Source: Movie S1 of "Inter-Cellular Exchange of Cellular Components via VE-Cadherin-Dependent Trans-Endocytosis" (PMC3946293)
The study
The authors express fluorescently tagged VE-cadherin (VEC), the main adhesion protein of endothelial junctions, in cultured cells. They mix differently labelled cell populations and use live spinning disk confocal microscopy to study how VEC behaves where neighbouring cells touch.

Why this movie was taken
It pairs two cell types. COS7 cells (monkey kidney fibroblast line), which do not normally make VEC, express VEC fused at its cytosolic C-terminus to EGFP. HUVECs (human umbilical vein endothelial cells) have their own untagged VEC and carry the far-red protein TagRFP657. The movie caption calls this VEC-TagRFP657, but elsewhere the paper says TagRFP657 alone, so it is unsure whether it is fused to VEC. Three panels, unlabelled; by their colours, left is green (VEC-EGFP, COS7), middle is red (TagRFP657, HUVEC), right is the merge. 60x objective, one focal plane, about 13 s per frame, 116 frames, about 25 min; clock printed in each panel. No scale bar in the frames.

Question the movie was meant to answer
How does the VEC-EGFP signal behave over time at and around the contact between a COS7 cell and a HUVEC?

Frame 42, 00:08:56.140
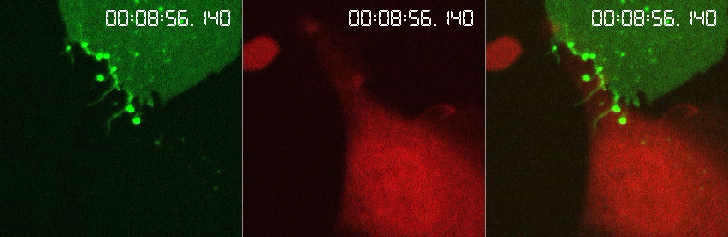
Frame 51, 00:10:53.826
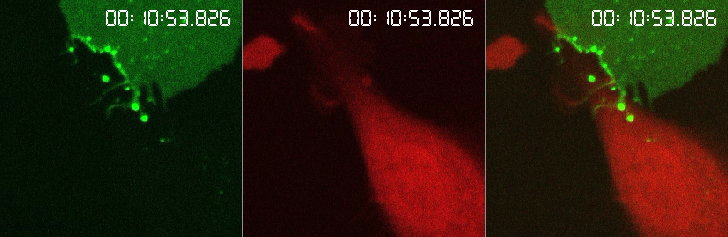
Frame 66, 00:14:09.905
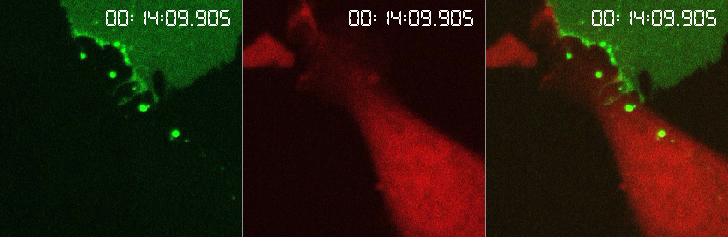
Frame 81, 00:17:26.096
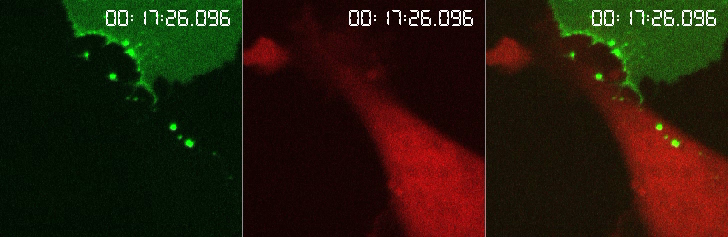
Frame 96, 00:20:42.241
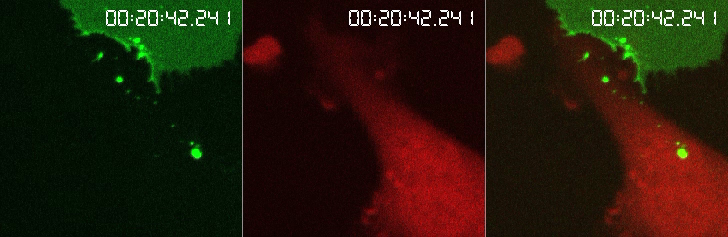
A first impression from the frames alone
Both tip beads creep first and then move fast, as if each crosses a release step. Frames: the outer bead separates slowly until about 13:04, and most of its travel comes between 13:30 and 14:09. The inner bead creeps until about 15:41, then opens a gap and leaves behind a narrow COS7 spike. Inference: the slow phase may be stretching of a tether or neck, and the fast phase transport after it is cut or torn. The same two phases in consecutive beads suggest a rule rather than an accident. The neck is never resolved, so a motor engaging late would look the same.

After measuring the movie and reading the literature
Two of four detaching adhesion beads dart inward
Of four beads of adhesion protein that lost their visible strand to the donor cell, two then shot into the neighbouring cell and two did not, so losing the strand does not by itself start the fast movement.

The tests that would show release, a membrane dye, faster z-stacks and perturbing scission or motors, cannot be run on this file. The count also goes against a rule: of four beads that lost their visible link to the COS7 cell, two then darted into the HUVEC and two did not.

What is seen is real. The outer bead advanced at about 0.9 µm/min, then at 5.4 for four frames from frame 62, then stalled and reversed. The inner bead went at 5.3 over frames 75-80, and still at 3.9 without the one hand-placed frame. Shuffled steps rarely reproduce the outer burst (p=0.0145; 0.036 relative to the HUVEC) or the inner shift (p=0.0003). A simple two-speed shift is not significant for the outer bead (p=0.19), because it runs and then stops.

The 'creep' needs correcting. For the inner bead it is mostly shared movement: two other beads moved at 0.8 µm/min, leaving about 0.3 relative to one of them. For the outer bead it is back-and-forth, out 8.7 pixels in three frames and back in two.

The first reader said the neck is never resolved. A faint VEC-EGFP link is measurable. The inner bead's link drops from 25 to 4 grey levels at frame 76, as its burst starts. The outer bead's case is looser: its last faint signal is at frames 61-62, but a second measure puts it near background from frame 56. That link had also disappeared at frames 45-46 and come back, so visible loss is not proof of a cut. Beads C and D lost theirs at about 47 and 63; their best speeds, 1.6 and 2.0 µm/min, resemble the outer bead's slow phase (1.8) rather than its burst.

The best reading is that losing the link permits ordinary stop-and-go transport but does not start it. Late motor or track engagement is nearly as likely; the outer bead met a green punctum during its burst. At 13 s per frame, pull and tear cannot be ordered. The other movies are too slow, and S2 and S4 show beads separating with no obvious run.

The paper reports budding and pulling and shows this bead every five minutes in Fig 2B; Fig S1 counts vesicles over hours. Pinching-off is known from Eph/ephrin trogocytosis and bursts with pauses from endosomes. What is added is small: in one contact, link loss was followed by a burst in two of four beads.

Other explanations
1. LATE MOTOR OR TRACK ENGAGEMENT, with the strand thinning or tearing as a consequence or independently (about 35%). For: C and D are released without running; A's link fades some frames before its burst; A meets a small green punctum at frames 64-66. Against: B's link loss and burst coincide; A made quick excursions while linked. 13 s sampling cannot order pull and tear.
2. STOP-AND-GO MOTION WITH NO ROLE FOR THE LINK (about 10%). For: A stalls and reverses later; 2 of 4 beads give no run. Against: shuffled steps rarely give A's burst (p 0.0145 raw, 0.036 relative) or B's shift (p=0.0003). The permutation assumes independent steps, so these p values are approximate.
3. HUVEC PROCESS MOVEMENT OR DRIFT. Explains most of B's creep; not the bursts (A 5.4 against red spot 0.5 over 62-66; B +5.3 against red spot -0.5 over 75-80). Rejected for the bursts.
4. STRAND LEAVING THE FOCAL PLANE (about 5%). The link that vanished and returned at frames 45-48 shows this, or thinning below detection, can happen.

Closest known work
NEAREST: PMC3946293 (source; text passages, Fig 2 and Fig S1 opened): same movie, budding and pulling reported. Left as new: bead tracks, the burst, and that visible link loss is followed by a burst in only 2 of 4 beads.
PMC6781437, Gulp1 in Eph/ephrin trogocytosis (passages read): live imaging of clusters pinched off and internalised by the responder, with dynamin recruited. Same kind of event, other receptors; passages read do not relate speed to link loss.
PMC3167862, early endosome motility (passages read): bursts linked by pauses, dynein-driven, up to about 8 µm/s. Same stop-and-go pattern; far faster than the roughly 0.1 µm/s averages here, and no donor link.
PMC4947187, pacsin2 and VE-cadherin (passages read): 9% of internalised VEC vesicles come from neighbours; no comparable tracking seen.
PMC5557494, claudin cross-over endocytosis (abstract only). PMC5836524, EphB2 trans-endocytosis (abstract only).

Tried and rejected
REJECTED CLAIM: that both bursts are triggered at the moment the strand vanishes. An independent link measure places A's fading up to 6 frames early, shows an earlier loss that reversed, and shows C and D losing the link without a burst.
FAILED RUNS: first tracker; first statistics run, missing frames; first link script (fixed in 41).
LIMITS: tracker lost B at frame 80, re-seeded at 81 and frame 80 placed by hand. Late COS7-edge readings at column 180 in a check (about 141-144) are false, caught by bead A. Frames 48-58 of the A-to-spike line are contaminated by neighbouring spikes. Bead brightness dropped (saturation). HUVEC texture flow not attempted; a red spot and beads C, D served as references.
UNFAVOURABLE NUMBERS: A's shift tests p=0.19, 0.41 and 0.59 (relative to red spot); B's fastest 4-frame run raw p=0.055.

